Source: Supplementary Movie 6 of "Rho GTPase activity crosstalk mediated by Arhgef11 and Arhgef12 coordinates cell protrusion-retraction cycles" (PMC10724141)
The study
The authors examine how the activities of the Rho GTPases Rac, Rho and Cdc42 influence each other in cultured mammalian cells, and how this relates to local cell protrusion and retraction. They film activity sensors and a family of Rho-activating proteins, the Lbc-type GEFs.

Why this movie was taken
It follows one of these GEFs, Arhgef11, in a living A431 cell that changes shape and migrates spontaneously, with no drug or light perturbation, on fibronectin-coated glass. Green is mCherry-tagged Arhgef11. Magenta is mCitrine, a cytosolic cell volume marker used to detect the cell attachment area. Imaging is TIRF, which shows only a thin layer next to the glass. Single merged panel. Stated rate is 6 frames per min (10 s apart); the printed clock (min:s) runs from 00:00 to 29:50. The file holds about 152 frames, fewer than that rate implies, so some may be missing. No scale bar; the related figures use 0.26 µm per pixel, but it is unsure whether this applies to the movie.

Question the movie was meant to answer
Where is Arhgef11 signal found near the glass-facing membrane over time, and does its distribution relate to movements of the cell edge?

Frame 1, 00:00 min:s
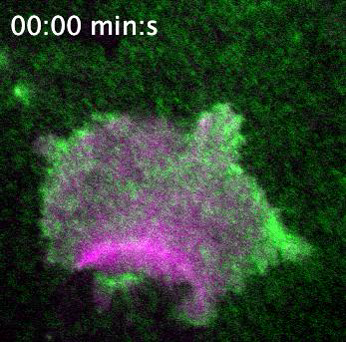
This A431 epidermoid carcinoma cell is gripping fibronectin and is already irregularly polarized. Its edge normally advances where Rac and Cdc42 drive actin polymerization, and withdraws where Rho, through ROCK and formins, builds contractile actomyosin. Arhgef11 (PDZ-RhoGEF) loads Rho with GTP. From other work, it can be recruited by Gα12/13 and binds actin, and the PH domains of Lbc-type GEFs bind active Rho, which could let Rho attract its own activator. The tagged protein reports where the GEF sits, not whether Rho is active there.

At the start, Arhgef11 is unevenly distributed along the basal surface. It is enriched relative to the cytosolic mCitrine in the blunt lobe, along one flank running into a tapered corner, and in patches on the opposite margin. The cell centre holds a more mixed, grainy signal. mCitrine instead peaks in a band along the concave side, probably because more cytoplasm lies within the TIRF layer there, so Arhgef11's low relative signal in that band need not mean exclusion. Likewise, thin edges hold little cytosol, which exaggerates the contrast.

The tapered corner and concave margin suggest tension between adhesions, but one frame cannot tell retraction from protrusion. The following frames must show whether GEF-rich edges withdraw, advance or stall.

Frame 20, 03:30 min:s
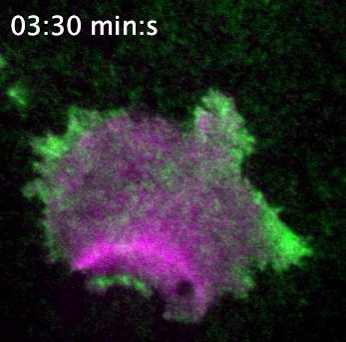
The cell is extending several Arhgef11-rich margins, so the GEF's presence does not by itself make an edge withdraw. Over 3.5 minutes the blunt lobe creeps outward at its tip and outer flank, and the opposite margin pushes out ragged, GEF-rich projections, probably through Rac/Cdc42-driven actin assembly. In other migrating cells, Rho is also active at protruding edges, where formins could help build actin. Arhgef11 might instead accumulate there to prepare a later retraction, or simply stand out because these margins are so thin.

The tapered corner behaves differently: its tip holds its place while the GEF-rich zone behind it broadens, and the flank leading to it sprouts a short spike that then shrinks. This fits an anchored corner, though adhesions are unlabelled. The concave side is also spreading: its narrow Arhgef11-lined fringe lengthens toward the neighbouring lobe, so attached membrane begins to fill the gap between them. Arhgef11 looks weaker across the cell centre, but the background outside the cell fades too, so this is not firm evidence of GEF moving to the edge.

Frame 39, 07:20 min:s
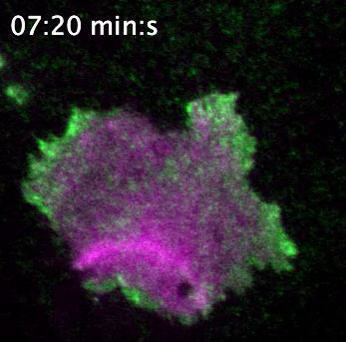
The Arhgef11-rich tapered corner is now giving way. Its tip slides steadily inward and the zone becomes blunter, while the broad GEF accumulation shrinks to a bright remnant at the tip. Rho-driven contraction could be pulling slipping adhesions inward, with Arhgef11 concentrating beforehand and dispersing as the corner shortens. Membrane lifting out of the TIRF layer could also dim the signal, although bleaching alone is unlikely because the margin opposite the corner stays bright.

Yet GEF and retraction do not match simply. The top margin beside the blunt lobe, poor in Arhgef11, withdraws into a notch, and a weakly marked stretch near the concave side also pulls in. Meanwhile GEF-rich projections opposite the corner fill into a broader front, and the lobe's tip widens.

The concave side completes the spreading it had begun: its Arhgef11-lined fringe joins the neighbouring lobe by about 04:40, then mCitrine spreads outward beyond its bright band, probably as cytoplasm fills the new lamella.

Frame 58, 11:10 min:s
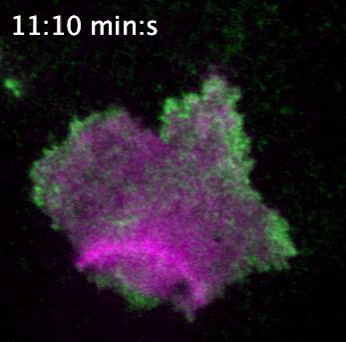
The cell is shifting its main protrusion to the blunt lobe. The lobe's tip pushes out and, from about 08:30, a rounded, Arhgef11-rimmed projection grows sideways into the notch that had withdrawn earlier, probably by Rac/Cdc42-driven actin assembly. Arhgef11 lines this sideways front and the outer flank, yet the newest tip carries less relative to mCitrine. Arhgef11 may lag behind the newest membrane, or cytoplasm may have filled the tip.

On the opposite margin, the GEF-rich projections that advanced earlier now smooth out, dim and pull back modestly. This fits Arhgef11 building up during protrusion and feeding a later Rho-driven retraction, although Rho activity is unseen here. The tapered corner breaks the pattern: its tip has stalled while the bright GEF remnant disperses into an even band along the corner's outer edge, so the retraction ended without a fresh Arhgef11 build-up.

The margin beside the concave side also draws in, leaving a thin spike that suggests lingering attachment, while the mCitrine band lengthens toward it.

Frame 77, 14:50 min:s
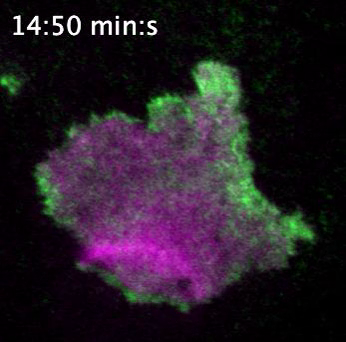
The cell now loads Arhgef11 into the blunt lobe's tip as that tip slows, which supports the lag I suggested over cytoplasm simply masking the GEF. The tip makes most of its advance by about 12:30 while its Arhgef11 signal stays mixed with mCitrine. It then slows, and from about 12:50 Arhgef11 builds, most clearly along its inner side, roughly doubling at the tip and filling the head by 14:50. Active Rho, or newly assembled actin, could be recruiting the GEF and bringing protrusion to a halt, but the tip has not retracted. In PDGF-stimulated fibroblasts, Rho activity likewise reappears at the edge when protrusion stalls (PMC4766498). Closer membrane contact or thinning cytoplasm could contribute.

Elsewhere the timing differs. The sideways projection keeps creeping into the notch with Arhgef11 already on its rim, and the tapered corner, stalled earlier, pushes a new GEF-rich point from its outer shoulder while its old tip recedes. Arhgef11 also gathers on the flank between corner and lobe, which hardly moves. The opposite margin withdraws slightly, still Arhgef11-lined, and the spike near the concave side is absorbed.

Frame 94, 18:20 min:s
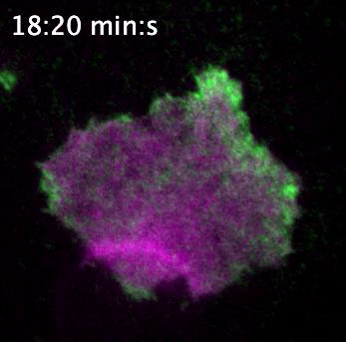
The cell now opens a new protruding front along the flank between lobe and corner, which was loaded with Arhgef11 while it hardly moved. The flank straightens by about 17:10, then bulges outward by 18:20, with Arhgef11 riding its edge and breaking into patches as the front rounds. This weakens my suggestion that the GEF simply halts protrusion. Rac/Cdc42-driven assembly could be overriding Rho here, or Rho-driven formins could be helping.

Meanwhile the corner's GEF-rich point withdraws, mostly after 16:30, and merges with the advancing front, so Arhgef11-rich membrane moves both ways side by side. The lobe's tip has pulled back slightly, minutes after filling with Arhgef11, which fits delayed Rho contractility. Yet the sideways projection loses its Arhgef11 rim without clearly retracting.

On the concave side, the lamella's Arhgef11 fringe dims before its outer strip is lost after 17:40, opening an existing dark gap into a notch. There the membrane may have detached, or just lifted beyond TIRF reach.

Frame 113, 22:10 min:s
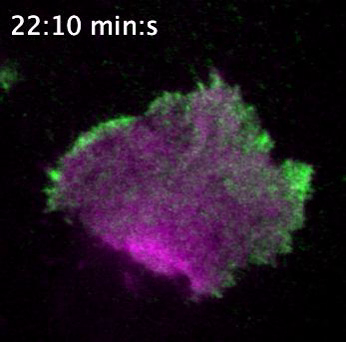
The cell delivers the retraction that its Arhgef11-filled lobe seemed to forecast. The lobe's tip pulls back mostly before 20:10, losing its GEF as it shrinks and leaving thin spikes, probably retraction fibres still attached to fibronectin. This supports Arhgef11 loading before Rho-driven contraction, though Rho remains unseen.

The flank front first keeps advancing with Arhgef11 on its edge. From about 20:50 a GEF-rich stretch loses signal and buckles inward, splitting the front into two Arhgef11-bright heads; the one nearer the corner still pushes out. Contraction and protrusion thus sit side by side, perhaps decided by local adhesion or Rac.

The concave side retracts differently: its lamella, Arhgef11-marked only at a shrinking outer tip, is gone by 21:30, bringing the mCitrine-rich band to the edge. Withdrawal there needs no obvious Arhgef11 build-up; contraction elsewhere or another GEF could pull it.

On the upper part of the margin opposite the corner, Arhgef11 builds a continuous rim while the edge smooths and slowly draws in, most along its middle stretch. Here loading accompanies retraction rather than clearly preceding it.

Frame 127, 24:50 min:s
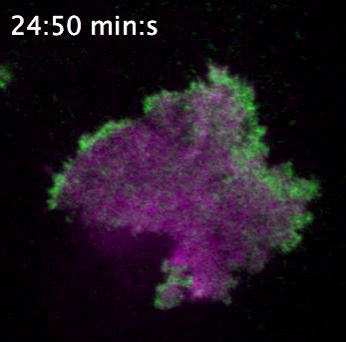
The cell is peeling off the glass along its concave side and gaining new contact at that side's end farthest from the margin opposite the corner. The mCitrine-rich band thins until about 23:50, then gives way to a deep notch, again without obvious Arhgef11 build-up. A faint mCitrine haze remains beyond the new border, suggesting that cell body still overhangs there, so some of this "retraction" is probably membrane lifting.

Nearby, an isolated Arhgef11-rich patch appears by about 23:10, enlarges and joins the footprint by 24:50. It is probably a protrusion touching down from above, so the GEF is present almost from first contact.

The lobe resumes spreading along its flank-facing side, with Arhgef11 lining the advancing edge. The head nearer the corner disperses its dense GEF while its tip still inches outward, so high Arhgef11 does not reliably forecast withdrawal. The continuous rim opposite the corner keeps drawing in, fastest along its middle, while its Arhgef11 stays high. Rho-driven contraction under the loaded rim would fit, but neither contraction nor Rho is imaged.

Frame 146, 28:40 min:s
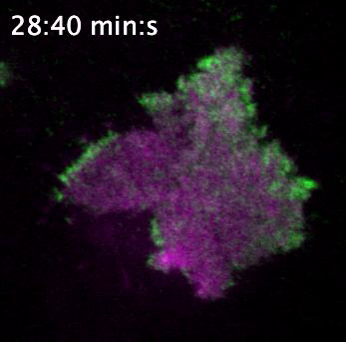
The cell is again pushing its lobe outward while drawing in the margin opposite the corner, and Arhgef11 marks both. A narrow spike at the lobe's tip lengthens, then broadens by about 26:50 as its advance slows and Arhgef11 builds at its tip. When the tip speeds up again, mainly after 27:30, its newest membrane is once more poorer in Arhgef11 than the head behind it. This repeats the lag seen in the lobe's first extension: the GEF loads as an edge slows and thins out as it races ahead.

The continuous rim opposite the corner keeps retracting and speeds up after 26:50, straightening and leaving small fragments outside, probably retraction fibres. Its Arhgef11 falls as withdrawal quickens. Between this rim and the sideways projection, a weakly marked stretch of top margin collapses inward from about 27:30, so a strong retraction again proceeds with little GEF.

On the concave side, the newly attached patch shrinks from 25:30 and is lost as a separate contact by about 27:30, while the notch's inner wall beside it re-advances with an Arhgef11-lined edge. The bay between lobe and corner partly fills, with weaker, patchy GEF, while the Arhgef11-rich corner head narrows and just begins to recede.

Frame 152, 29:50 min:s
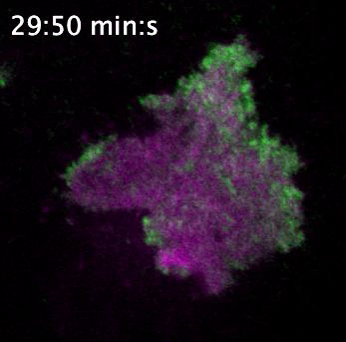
The cell ends the recording pulling in the Arhgef11-rich head at the corner while the flank beside it pushes out. The head loses its brightest Arhgef11 by 29:10 and recedes bluntly. Just beside it, a rounded bulge has advanced by 29:10 and creeps on, also Arhgef11-lined. Rho-driven contraction probably wins at one and Rac/Cdc42-driven assembly at the other, though neither activity is seen.

The lobe's tip is still advancing quickly. Its head carries Arhgef11 but gains none, and the newest tip is the poorest part, so the loading that preceded the lobe's earlier retraction has not recurred. The rim opposite the corner now withdraws at its fastest while its Arhgef11 shortens and breaks up. The weakly marked top margin between rim and lobe keeps caving in, and the notch's inner wall still advances with Arhgef11 on it.

Overall, Arhgef11 marks edges moving in either direction, but not equally: over the movie its edge signal peaks a minute or two after outward movement, and the fastest-withdrawing edges carry least. This fits recruitment during or just after protrusion, perhaps by active Rac or new actin, more than a simple mark for retraction.

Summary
The A431 cell reshapes its footprint by protruding and withdrawing at several margins at once, probably through Rac/Cdc42-driven actin assembly and Rho-driven actomyosin contraction. Arhgef11, which activates Rho, concentrates in changing patches along many of these edges, while the centre keeps a weaker, mixed signal.

By 07:20 GEF-rich projections advanced on the margin opposite the tapered corner, while the corner gave way and the concave gap filled. The blunt lobe extended until about 12:30, loaded Arhgef11 from about 12:50 and retracted mostly between 18:20 and 20:10. The flank between lobe and corner, loaded while nearly still, bulged outward by 18:20 and split by 22:10. The concave side lost contact between 17:40 and 24:50, largely without Arhgef11 build-up. The rim opposite the corner drew in from about 18:20 while it loaded, fastest after 28:40 as its Arhgef11 declined. By 29:50 the lobe had re-extended and the attached area had shrunk by nearly a fifth from its largest values, shifting toward lobe and flank. GTPase activity was not imaged.

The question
The movie largely answers where, and partly how it relates to movement. Arhgef11 is enriched relative to mCitrine in peripheral patches and rims at every time shown, although thin edges hold little cytosol and exaggerate this. Its relation to movement is modest but biased toward protrusion: along the outline, Arhgef11 correlates with outward edge velocity, most strongly one to two minutes later (peak about 0.3, against 0.1 to 0.2 for time-shifted comparisons). The fastest-retracting edges carry least. Loading still does not fix direction: the loaded lobe tip later retracted (18:20 to 20:10) and the opposite rim withdrew while loaded (18:20 to 26:50), but the flank advanced (18:20). The concave side and, after 27:30, the top margin beside the rim withdrew with little Arhgef11. In the Rho-sensor cell from the same study, the same kind of measurement gives the opposite sign, with signal at retracting edges, so Arhgef11 position is not simply a readout of Rho activity. One cell per probe cannot establish cause; many cells are needed.

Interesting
First, neighbouring Arhgef11-rich edges move oppositely: the corner's point withdraws as the flank advances (18:20), and the corner head recedes beside a growing bulge (29:50). Local Rac or adhesion strength may decide the outcome. The motion is clear, the cause a guess. Imaging Arhgef11 with Rho and Rac sensors and paxillin would test it.

Second, Arhgef11 at the lobe tip follows slowing. It nearly triples between the fast advance near 11:10 and the stall near 17:00 to 17:40, just before the main retraction, and thins again as the tip speeds up after about 27:30. Active Rac or new actin might recruit the GEF with a delay and so couple protrusion to later Rho activity; Rho could add to this, since Lbc-family PH domains bind active RhoA (PMC5988292). I am fairly sure of the timing in this cell, unsure of the mechanism. Acute Rac activation or inhibition, with PH-domain and actin-binding mutants, could separate these.

Third, the concave side peels away leaving a faint mCitrine haze, and a GEF-rich patch attaches nearby (about 23:10), then is lost as a separate contact by about 27:30. This suggests lifting and brief touchdown, with Arhgef11 possibly already on the descending membrane. I am moderately confident; combined TIRF and confocal z-stacks would tell.

